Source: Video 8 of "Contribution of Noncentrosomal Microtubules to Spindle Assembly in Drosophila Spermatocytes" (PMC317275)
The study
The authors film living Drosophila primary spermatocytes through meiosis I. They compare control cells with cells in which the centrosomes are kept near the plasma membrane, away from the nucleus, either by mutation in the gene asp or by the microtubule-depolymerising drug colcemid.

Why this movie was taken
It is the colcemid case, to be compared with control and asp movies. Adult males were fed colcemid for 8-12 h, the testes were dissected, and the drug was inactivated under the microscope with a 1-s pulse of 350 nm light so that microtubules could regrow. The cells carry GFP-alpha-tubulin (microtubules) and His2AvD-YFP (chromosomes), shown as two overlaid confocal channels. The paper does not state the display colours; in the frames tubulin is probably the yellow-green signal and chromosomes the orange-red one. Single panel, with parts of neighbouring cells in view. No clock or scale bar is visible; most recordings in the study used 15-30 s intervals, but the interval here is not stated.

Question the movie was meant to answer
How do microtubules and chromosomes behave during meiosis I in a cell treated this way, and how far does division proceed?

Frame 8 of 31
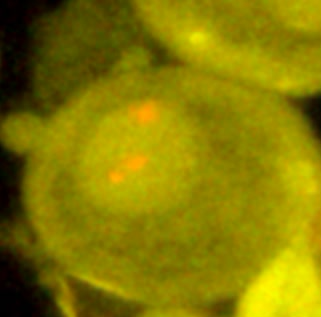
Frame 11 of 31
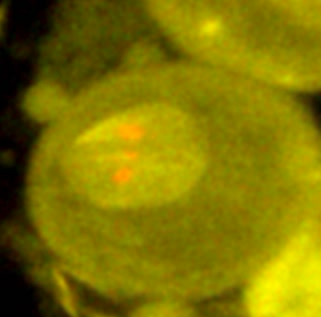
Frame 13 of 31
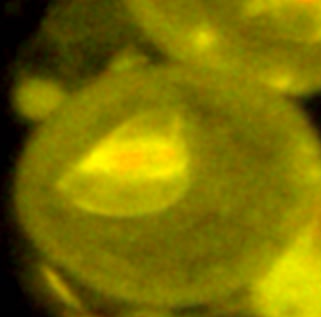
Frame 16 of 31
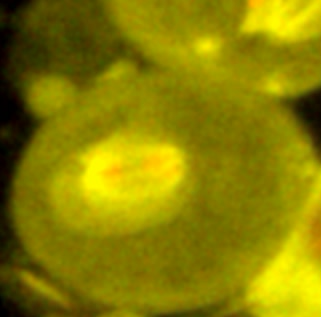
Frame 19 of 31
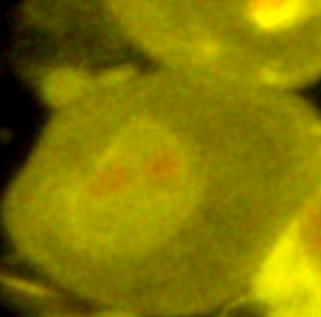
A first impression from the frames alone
A bipolar spindle forms without visible polar asters while a presumed centrosome stays at the cortex. Seen: scattered bundles become a dense two-ended spindle by frame 13, with no aster at either end. The cell's cortical tubulin focus stays far away and no visible fibre connects it. The upper neighbour also shows a bright spindle while its foci remain near the membrane (frames 14-18). Inference: bundling and pole focusing can probably be done by motors and local nucleation, with asters dispensable for bipolarity. The same layout in two cells makes it less likely to be an accident.

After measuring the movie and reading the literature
Spindle forms while its centrosomes stay at membrane
In one drug-treated fly sperm-precursor cell, a two-ended spindle forms in the nuclear region while two presumed centrosome spots stay at the far edge, which is the main result of the paper itself and is shown there for this very cell.

Two things first. No centriole marker is present in this movie, so a hidden centriole pair cannot be excluded from it alone. My search for fibres joining asters to the spindle was too weak to decide: it found only 3 of 6 intended positives, and frames 14 and 16 came out slightly above their own sham lines.

What is seen holds for one cell of the two claimed. In the central cell the tubulin in the nuclear region is even at frame 8, forms bundles at frames 11-12 and is one bright body about 108 by 47 pixels at frame 13. Chromosomes gather in its middle and part into two masses by frame 16. Tubulin is dense near both ends but drops away outside them, with no compact focus, while control spindles have one at each tip. The right end is blunt. On the far cortex there are two foci rather than one, more than a spindle length away. By eye no fibre joins them to the spindle. A brightness jump at frame 16 comes too late to explain assembly.

The neighbour's two foci also stay at the membrane, but its spindle is cut by the frame edge and looks forked in the wider published crop, so it is not a second two-ended case. Among other movies the layout is clear in Videos 3 and 4, ambiguous in Video 6, and absent in both controls, where asters sit at the poles.

The best explanation is that spindle microtubules arise and are sorted in the nuclear region while the centrosomes are held at the membrane. Figure 5 marks two membrane asters in this very cell, and Figure 1 shows membrane-bound centrioles and organising centres after colcemid. The cause is untested here: nothing addresses motors, and local nucleation rests on the paper's reconstructions, ten of ten cells at nuclear envelope remnants. Nor are asters dispensable in general. Only 22% of 32 colcemid cells behaved like the Figure 2 cell and 28% of 43 asp cells were truly anastral; the authors doubt that such spindles are a robust back-up, and grant that leftover drug could matter.

The paper states this result in its abstract, counts it and shows this cell. Later asterless work agrees that centrosomes are not needed for spindle microtubules but places nucleation at kinetochores and chromatin. The observation is real in one cell and already published, so nothing new is left.

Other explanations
1) A centriole pair lies at a pole out of the imaged depth; probability about 0.04. For: no centriole marker. Against: two cortical foci, both marked in Fig. 5, and no aster at either pole. 
2) Thin or out-of-plane astral fibres reach the right pole, so the spindle is not fully anastral; probability about 0.12 and compatible with a locally nucleated origin. For: aster-joined spindles are among the paper's colcemid outcomes, and frames 14 and 16 exceed shams slightly. Against: no fibre is seen by eye, and one of two unconnected lines in Video 4 frame 34 also gives 4.3%. 
3) The frame-16 jump or focus drift makes the spindle appear; below 0.01. For: the jump is real. Against: assembly occurs in frames 10-15 and is followed by chromosome separation. 
4) A drug-recovery effect rather than a normal pathway; probability about 0.1, compatible with the main reading. For: the authors admit residual colcemid may affect bipolarity and segregation, and do not discard a neomorphic pathway. Against: asp cells without drug do the same.

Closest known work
PMC317275 (opened, whole text): the source; same cell, same claim, with counts. Nothing is left as new. 
PMC314476 (opened): the journal's synopsis of the same result. 
PMC4042853 (opened in passages): spermatocytes with centrosomes inactivated by asterless mutation still build spindle structures. Same: centrosomes are not needed for spindle microtubules. Differs: centrosomes are inactivated rather than held at the membrane, the arrays are poorly organised, and nucleation is placed at kinetochores and near chromatin. It cites Bonaccorsi 1998 on asterless (not opened).

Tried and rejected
Fibre search, two versions: first version's 86% positive withdrawn as a cell-edge effect; second version found 3 of 6 positives, and two of four frames exceeded shams slightly, so it decides nothing. Axial profile for pole foci: none beyond the ends, with control spindles as positives. Neighbour as second case: membrane foci confirmed, bipolar shape not. Frame-16 jump as cause: rejected, too late. Automatic segmentation at frame 12 measured one patch rather than a spindle, so its size there was not used.

